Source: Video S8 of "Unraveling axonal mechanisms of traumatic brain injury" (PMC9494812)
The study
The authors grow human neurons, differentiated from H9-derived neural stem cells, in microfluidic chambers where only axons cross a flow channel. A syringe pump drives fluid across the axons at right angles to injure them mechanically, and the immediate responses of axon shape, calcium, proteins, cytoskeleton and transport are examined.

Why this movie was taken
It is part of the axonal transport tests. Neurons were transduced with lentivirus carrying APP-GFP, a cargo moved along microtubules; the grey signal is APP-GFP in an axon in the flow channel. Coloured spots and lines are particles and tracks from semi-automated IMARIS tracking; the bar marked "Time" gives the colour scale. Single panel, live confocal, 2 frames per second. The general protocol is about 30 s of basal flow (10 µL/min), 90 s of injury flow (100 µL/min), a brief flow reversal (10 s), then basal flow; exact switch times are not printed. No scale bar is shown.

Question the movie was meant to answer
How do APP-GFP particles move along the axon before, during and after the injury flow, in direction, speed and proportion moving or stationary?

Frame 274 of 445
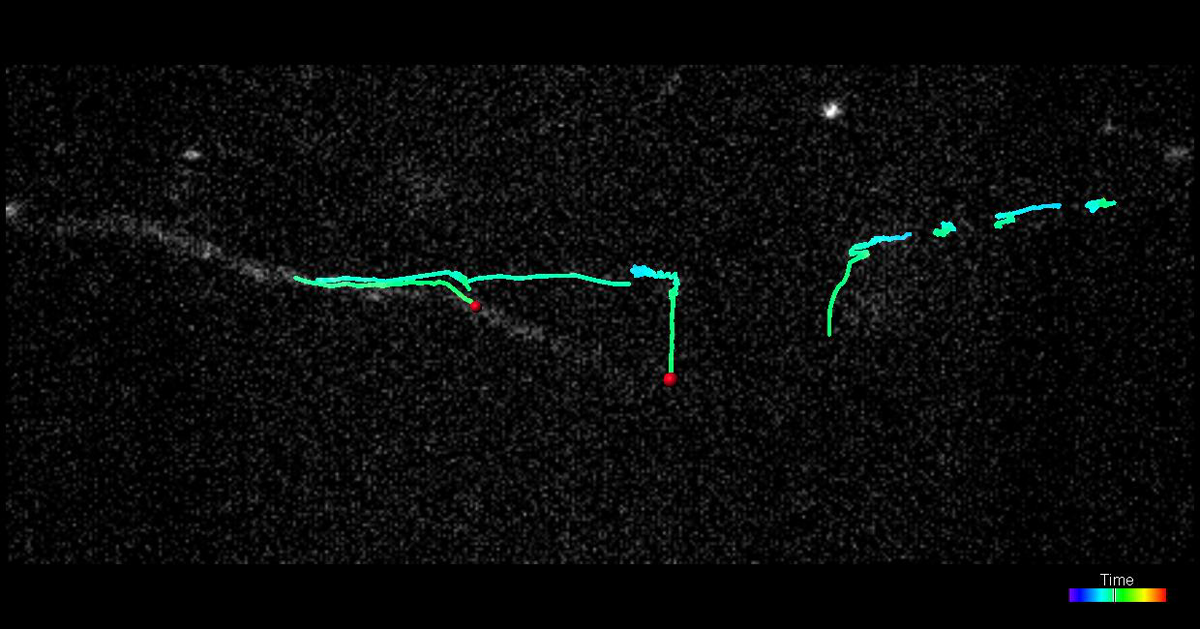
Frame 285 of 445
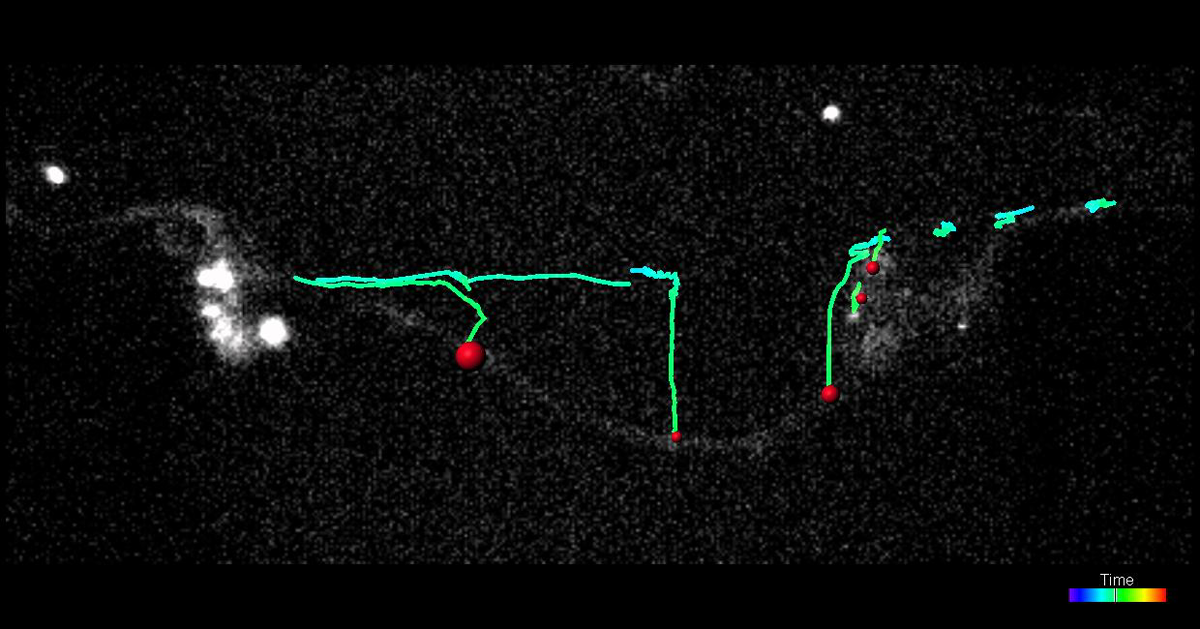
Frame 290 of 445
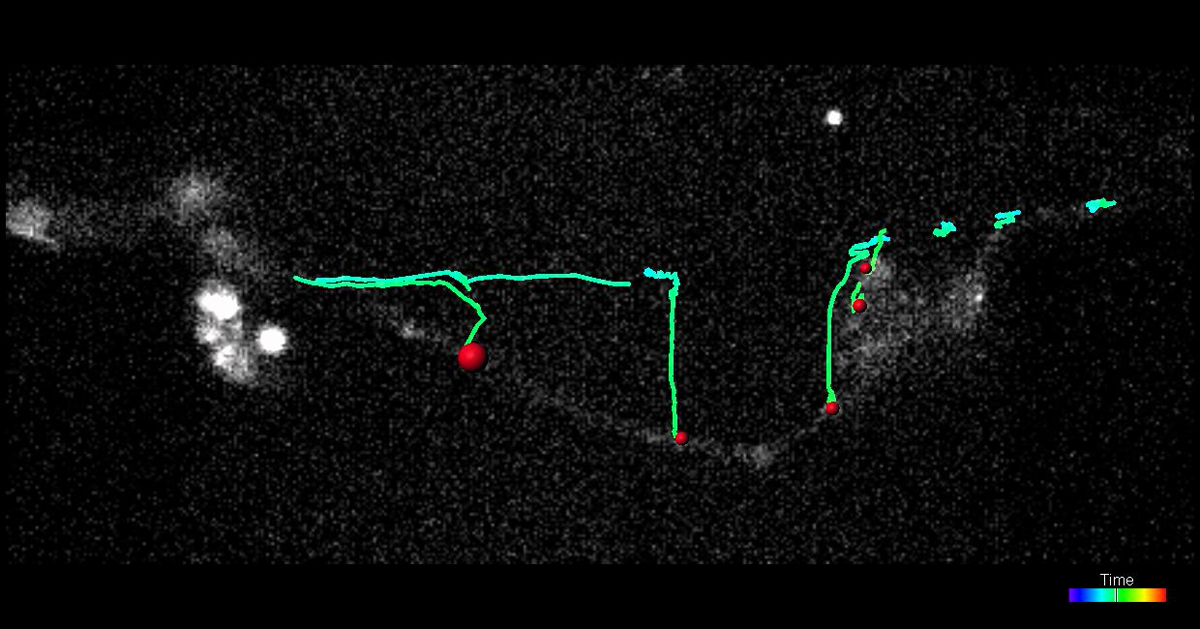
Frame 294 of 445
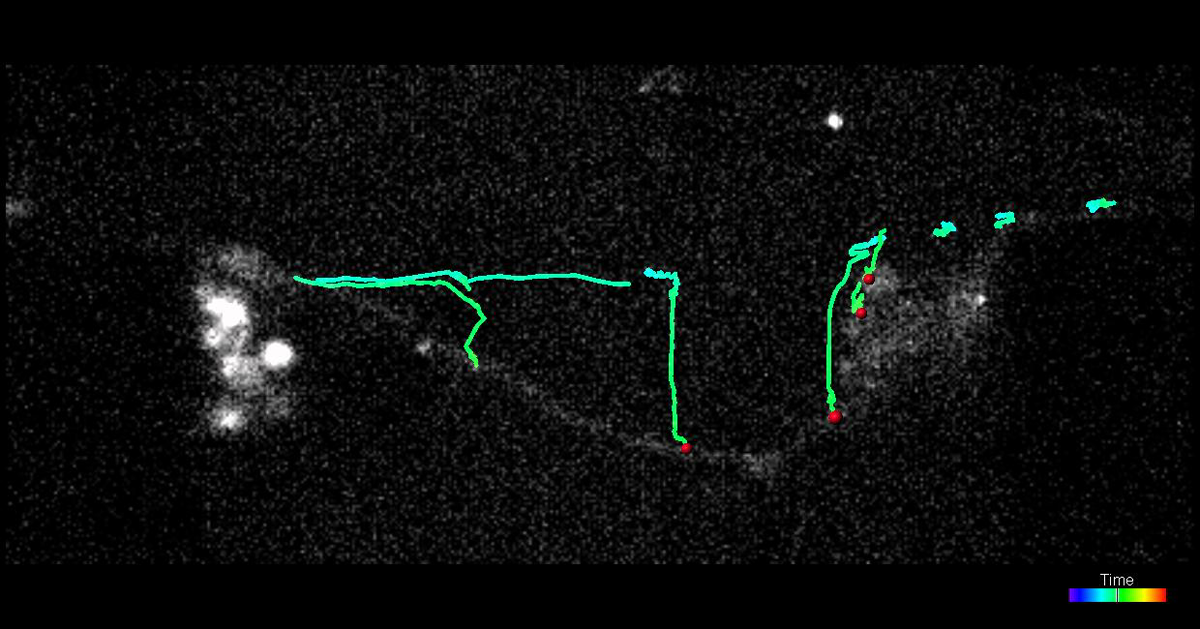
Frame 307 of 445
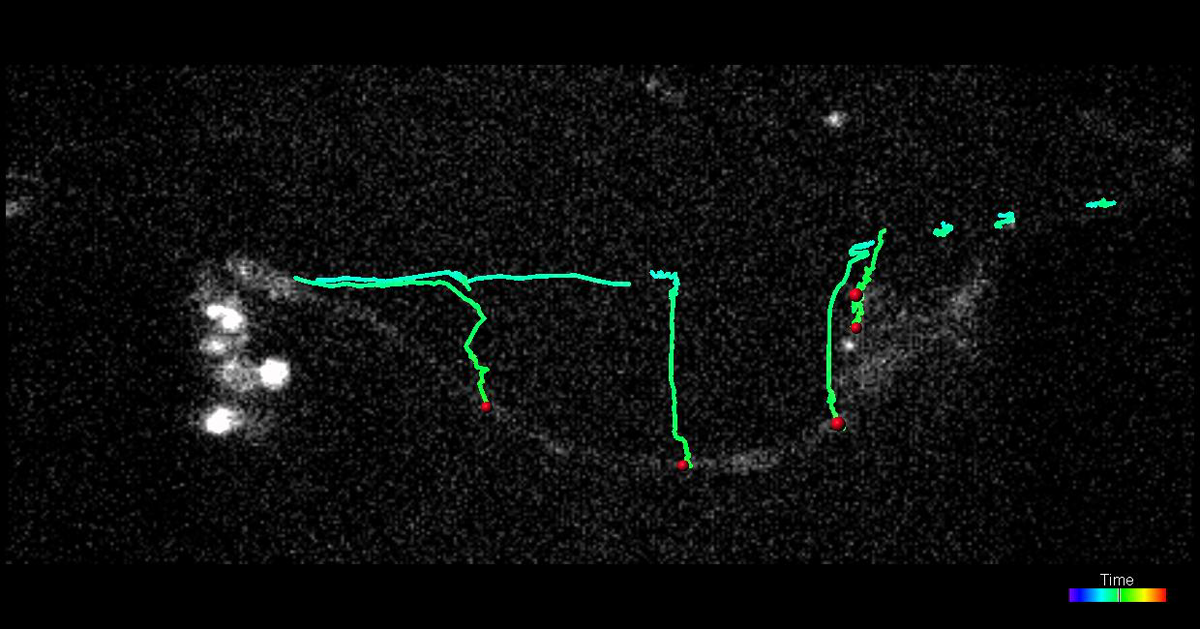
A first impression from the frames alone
Slow sag gives way to a sudden yield with material moving inward along the axon, first on the right and then on the left. Seen: after slow sagging the shaft bows sharply from about frame 260. Between frames 267 and 274 the round body, steady since frame 1, jumps inward along the axon direction and then stays. Haze covers the right limb, and by frame 285 bright bodies sit at the left bend. Flow is said to run across the axon, so flow alone does not readily explain sustained motion of the body along it. Inference: an adhesion or microgroove hold on the right may have failed and released slack, dragging attached material, with a smaller left slip following. This would be stick-slip failure rather than smooth elastic bending.

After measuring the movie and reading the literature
Flow-pushed axon creeps, then suddenly gives way
Under cross-flow one human axon sagged slowly for about two minutes and then bowed within about ten seconds while bright material moved in from the channel edges; two of five other movies from the same paper clearly show a similar late give and a third shows a gentler one, but why it gives was not tested.

The cause was not tested: there is no pump log, flow map, adhesion change or control here. What follows separates what is seen from that.

SEEN. One axon crosses a channel whose walls are probably the two fixed dark bands. It sags slowly, then from about frame 262 its middle falls 6-7 px per frame until about 284. A round bright body rests at x 1043 to frame 268, then passes 977, 867 and 836 and parks near 830 from 273. Haze enters from the right edge at 268 and ends as a cloud inside the right wall. Bright blobs enter on the left at 281-290 and pile up. A refocus at 274-276 follows the jump and cannot have made it, but overlaps a blur of the left limb at 272-278, so the right-then-left order is firm only for bright material.

AGAINST THE READER. The shaft was falling before right-hand material moved, and did not quicken when the body jumped. The jump therefore did not release the axon. Only one give is seen, so stick-slip is not shown.

INFERRED. The shaft lets go at different times along its length (x 480 and 900 near 270, x 350 near 288), as progressive loss of attachment would give. Signal is weak in places and this was measured in this movie alone. Inward motion has a simpler candidate: the pump withdraws fluid, which could suck material in from both grooves. An upstream filament is lost as the body jumps and may have been its tether.

REPEATS. Of five other movies, S4 and S5 clearly show a fast late give, S12 a gentler one; S10 sags gradually, S11 was not measured. S4 shows fibres trailing as it gives. The body jump is seen in none. Against pure detachment, S4, S5 and S12 later rise again, while this axon stays bowed to frame 430. Times differ (about 70, 97-120, 138 s), which argues against one pump switch, but this movie and S5 give near the nominal end of flow and reversal. Flow itself needs 90 s to build, so a late threshold is no surprise.

SOURCE AND LITERATURE. Fig. 7A plots the bow and Fig. 2 shows bowed axons; the passages read do not discuss the give. Only the source paper was opened; the searches gave listings with no direct match. What remains is a small mechanical point: injury time may differ between axons. It deserves a check with logged flow and beads, no more.

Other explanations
1. Inward suction as the main cause of the body, haze and blob motion (about 50%; compatible with the best account; untested). For: the pump runs in the withdrawal direction; material enters from both sides, with blobs crossing from the left edge. This undercuts the claim that flow cannot drive motion along the axon. Against: no flow map; the body stops abruptly and stays within about 10 px in x, so it must be held by something.
2. A neighbouring neurite gives way (about 35% for the body). For: an upstream filament with a bright body near (730,170) sags in step with the main shaft and is lost at about 271, as the round body jumps. Against: no visible link to the round body.
3. Pump step or reversal as trigger (about 30%). Frame 260 is 130 s at 2 fps and the time bar shows the movie starts near zero of about 590 frames; nominal injury ends at 120 s, then 10 s reversal. S5 also gives near this time (about 138 s). Against: S4 gives at about 70 s and S12 at about 97-120 s. No log, so each movie could have its own start.
4. Smooth viscoelastic bending without detachment (about 30%). For: smooth fall after 264, gradual S10, later recovery in S4, S5 and S12. Against: staggered onset and the sharp change of rate in S4 and S5.
5. Focus or display artefact: under 5% for body and bow; partly likely for the haze and left limb at 274-280.

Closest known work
The only paper opened is the source, PMC9494812: same axons and flow, bow plotted; what it leaves out, in the passages read, is the late give, its timing and the inward material. Seen only as search listings, NOT opened: PMC6811664 (uniaxial stretch of axons; whole substrate stretched, not cross-flow), PMC9583024 (model of axon viscoelastic damage), PMC4532915 (tension-driven axon assembly), PMC4222451 (stable and unstable peeling of tapes, general mechanics). Seven searches (40 and one that returned no results because calls ran out; six gave results) found no direct match in titles or abstracts. This is weak evidence of absence. That weakly attached neurites come off under shear is established knowledge.

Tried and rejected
Automatic contour length: failed. A rough hand estimate of added shaft length from tracked spots was dropped because the spots are moving cargo. A feature moving from x about 1100 to 1010 at frames 277-300 looked like shaft pay-out, but a particle moved inward at much the same speed before the give (frames about 248-267), so it may be ordinary retrograde transport. Early x 720 positions: probably another blob, not used. Splice: not supported. Refocus as cause of the jump: rejected by timing. S12 values after frame 241 disturbed by the scale bar, not used.

